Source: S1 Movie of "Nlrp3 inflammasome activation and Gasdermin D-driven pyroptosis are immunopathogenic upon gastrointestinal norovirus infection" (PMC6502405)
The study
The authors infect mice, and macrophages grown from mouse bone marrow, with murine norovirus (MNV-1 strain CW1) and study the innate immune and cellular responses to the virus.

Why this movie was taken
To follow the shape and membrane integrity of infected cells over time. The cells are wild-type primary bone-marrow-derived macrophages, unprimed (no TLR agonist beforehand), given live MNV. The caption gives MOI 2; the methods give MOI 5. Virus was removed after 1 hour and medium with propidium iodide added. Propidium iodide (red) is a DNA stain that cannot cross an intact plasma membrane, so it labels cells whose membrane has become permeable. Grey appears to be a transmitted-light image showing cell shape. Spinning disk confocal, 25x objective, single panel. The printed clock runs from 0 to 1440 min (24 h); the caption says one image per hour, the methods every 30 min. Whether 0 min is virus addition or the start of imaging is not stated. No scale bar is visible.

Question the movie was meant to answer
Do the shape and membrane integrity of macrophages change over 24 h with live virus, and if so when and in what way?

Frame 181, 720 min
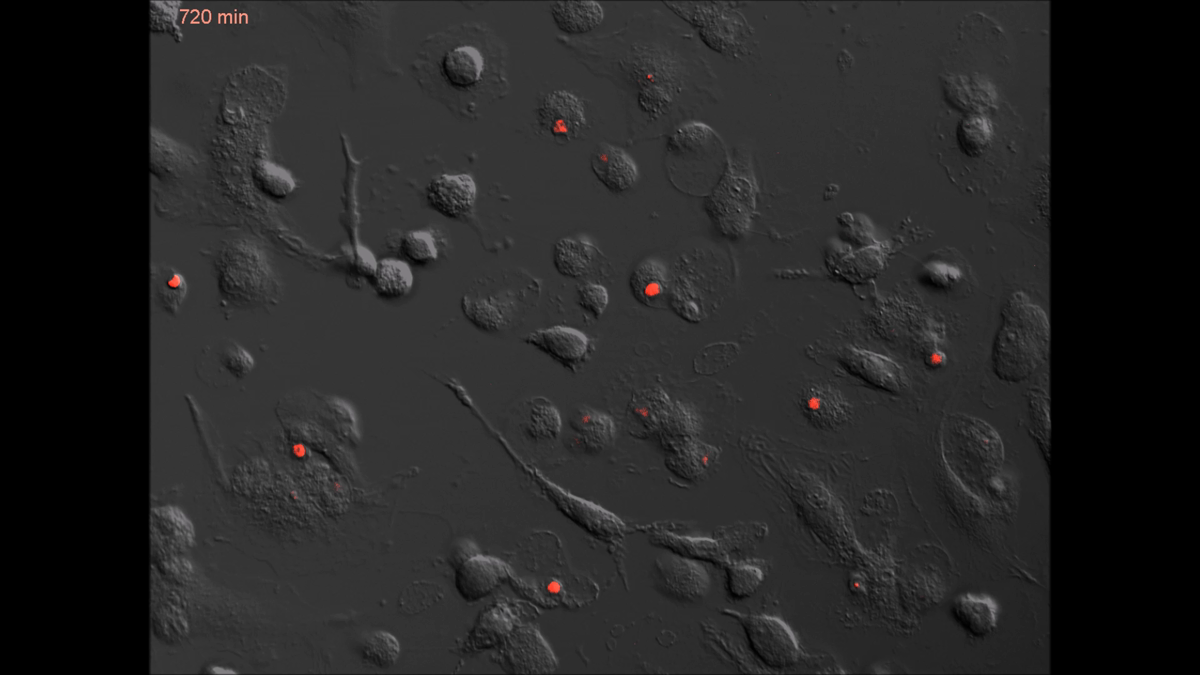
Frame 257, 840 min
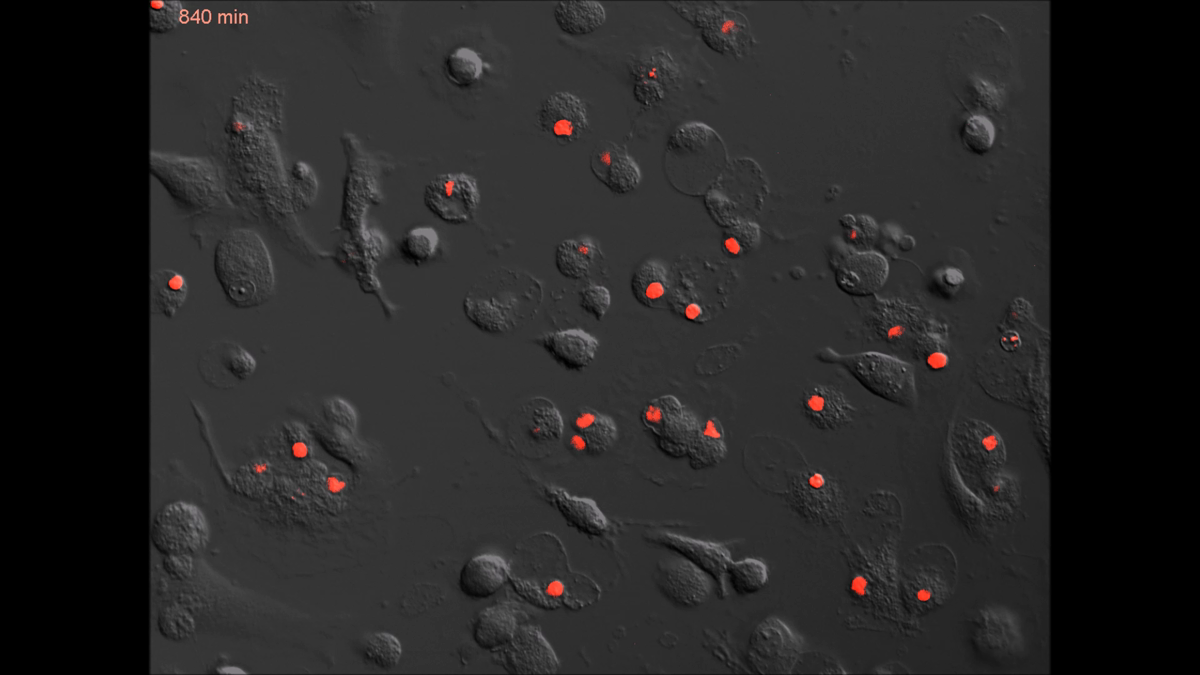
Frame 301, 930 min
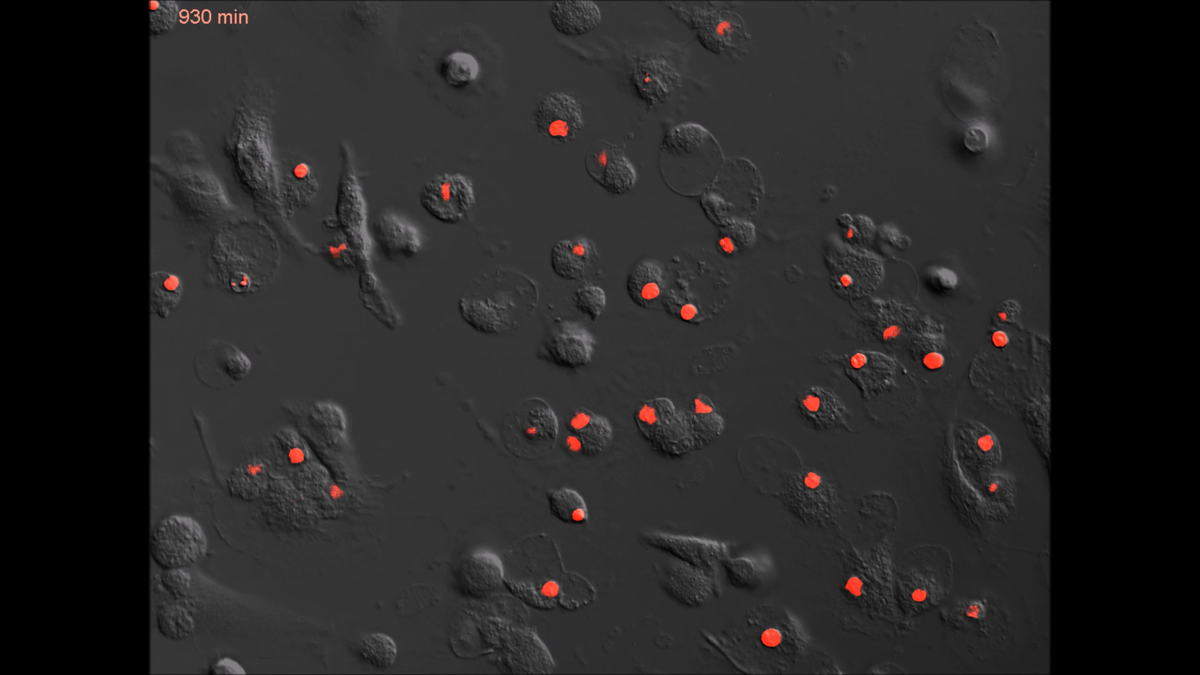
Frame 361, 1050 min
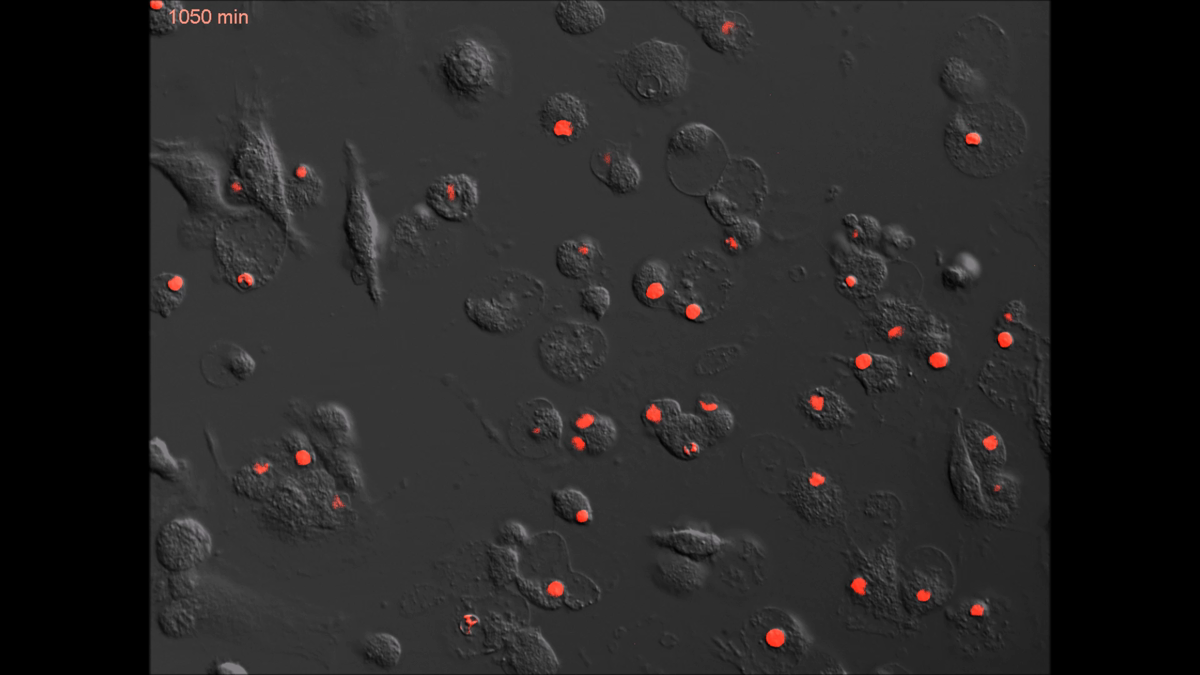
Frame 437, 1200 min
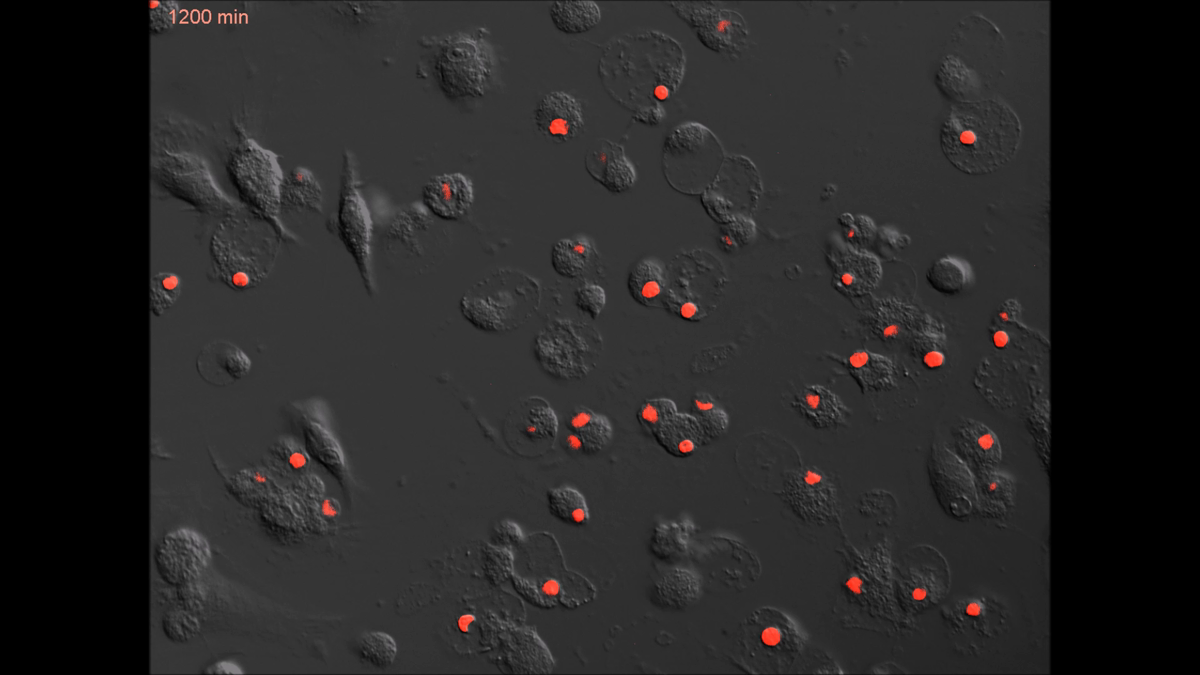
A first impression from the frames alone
A sharp ring, probably a condensed or rounded nucleus, appears shortly before collapse or dye entry in many cells. Seen: in transmitted light a small, crisp circle, sometimes with a concentric centre, appears in cells without nuclear propidium iodide. In most of these cells the next one to three intervals bring dye entry at or near the circle, flattening, or a ghost. The lower-right cell shows it at 750 min and takes up dye at 780 min. The upper-right dome shows it by 990 min and is a stained ghost at 1020 min. The trio cell shows it before partial staining at 1050 min. Inference: nuclear rounding or condensation may be a common step upstream of membrane failure, shared by cells that bleb and cells that balloon. The notes mention the ring in one cell only. It could serve as a label-free predictor of rupture. A vacuole or an optical effect of a detaching nucleus could look the same.

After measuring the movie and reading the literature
Full-sized nuclear ring precedes dye, then shrinks
In about half of the virus-infected mouse macrophages checked, a sharp nuclear outline showed one image before the red death dye entered, but in six of seven measured cells the nucleus was still full-sized then and was smaller only once dye was seen, so early nuclear shrinkage is not supported.

When a macrophage dies by bursting, does its nucleus change first? The first reader saw a crisp ring in cells about to take up dye and proposed early nuclear condensation. The ring is real and late, but the condensation reading is not supported.

First, the limits. There is no mock, UV-virus or DNA-stain movie, and images are 30-60 min apart. Cause, infection-specificity and the true moment of leakage are untested. The red display also jumps about 2.6-fold between two images both marked 720 min, and again at 840 and 1290 min; the 720-min example had already collapsed.

I scored 50 shuffled grey crops before opening the key. A crisp ring was present in 8 of 17 cells one image before dye, against 0 of 17 crops from the same spots four images earlier and 0 of 16 other live crops. I recognised some crops, five of the earlier crops were unscorable, and I chose the live controls. Nine of 17 deaths had no crisp ring. The ring is therefore fairly specific here but misses half the deaths.

In cells that take dye, the red appears inside the same circle, first in spots and then filling it. The circle is therefore the nucleus. In six of seven cells it measured 22-28 px before dye and 14-18.5 px once filled; the seventh was already small. Two rings followed for an hour did not shrink before dye, and three partly filled nuclei shrank further afterwards. Condensation is thus seen with or after dye, although shrinkage in the gap just before the first red image cannot be excluded.

Other results cut against a simple story. Three ringed cells became ghosts that never stained, where a vacuole is possible. Softer nuclear outlines were visible for hours in some cells.

The likeliest account, inferred, is that the dying cell swells smooth and pushes its nucleus aside, which makes it sharp; then the membrane fails and the nucleus condenses. The cell may already be leaky when the ring appears: the dye was at only 50 ng/ml, and propidium iodide lags a smaller dye in pyroptotic macrophages.

The source paper shows one 13-h still and, in the passages found, says nothing of nuclear shape; S7 Fig has only population curves and blots. Rounding and condensation at rupture are published for toxin-driven pyroptosis (PMC6294780). What is left is a possible full-sized rounding step before permeability. Hoechst and a fast small dye at one-minute intervals, with gasdermin-deficient and mock cells, would decide it.

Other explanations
1. Condensation upstream of membrane failure (first reader). For: the ring precedes visible dye, 8/17 versus 0/33, and one nucleus was already small. Against: 6 of 7 are full-sized in the last pre-dye image, 2 of 2 followed do not shrink in the prior hour, 3 of 3 shrink further after dye. About 0.1.

2. True nuclear rounding, without condensation, before permeability. For: several pre-dye rings are near-circular and crisp rings are absent four intervals earlier (0 of 17, five unscorable). Against: no DNA stain; earlier shape not measurable in most cells. About 0.2.

3. Already leaky when the ring appears, dye late. For: 50 ng/ml dye, filling over 1-3 intervals, gain steps, propidium iodide lags Sytox Blue in pyroptotic macrophages (PMC5682879). Against: ringed cells still have smooth, refractile bodies. About 0.35; compatible with the best explanation.

4. Vacuole or phagosome. About 0.05 for dye-taking cells; about 0.4 for the three that never stained. A red fragment lay in the 650,88 ring at 960-990 min.

5. Focus or display artefact as sole cause: 0.05. Rings persist over two to four time points in several cells, but red gain steps do shift onset times.

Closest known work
PMC6294780 (passages opened), the nearest: Hoechst and Sytox Green in primary mouse macrophages. Nuclei stay ellipsoid until Sytox positive, then round up and condense together with membrane rupture. Same: condensation with dye entry, same cell type. Differs: toxin triggers, DNA stain, fine timing. Left as new, if real: norovirus infection, and a sharp, near-circular, full-sized nuclear outline 30-90 min before visible dye.

PMC5682879 (passages opened): swelling coincides with pores and propidium iodide lags a smaller dye, which can explain a swollen cell without red.

PMC2753316 (passages opened): norovirus-infected RAW 264.7 cells show chromatin condensation with mostly intact membranes. This speaks for early condensation, but it is population counting in another cell line.

PMC6994697 (passages opened): label-free imaging separates lytic from apoptotic death; no ring in passages read.

PMC11310477 (keyword passages opened): not relevant to rings.

PMC11398682 (search result only): norovirus NS3 and macrophage apoptosis.

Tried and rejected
My first view that the ring is a weak marker was narrowed after the label-hidden test: crisp rings were absent from 33 control crops, though 9 of 17 deaths lacked one. An automatic ring detector gave 32,286 local maxima and did not separate rings from texture, so it was not used. Earlier runs returned nothing or failed on a library argument. Automatic circle fits locked onto nucleoli in several cells, so most diameters are hand readings. Automated onsets (69) included moving fragments and gain-step reappearances and were sorted by eye. Condensation before dye was tested by diameter and not supported in 6 of 7 cells.

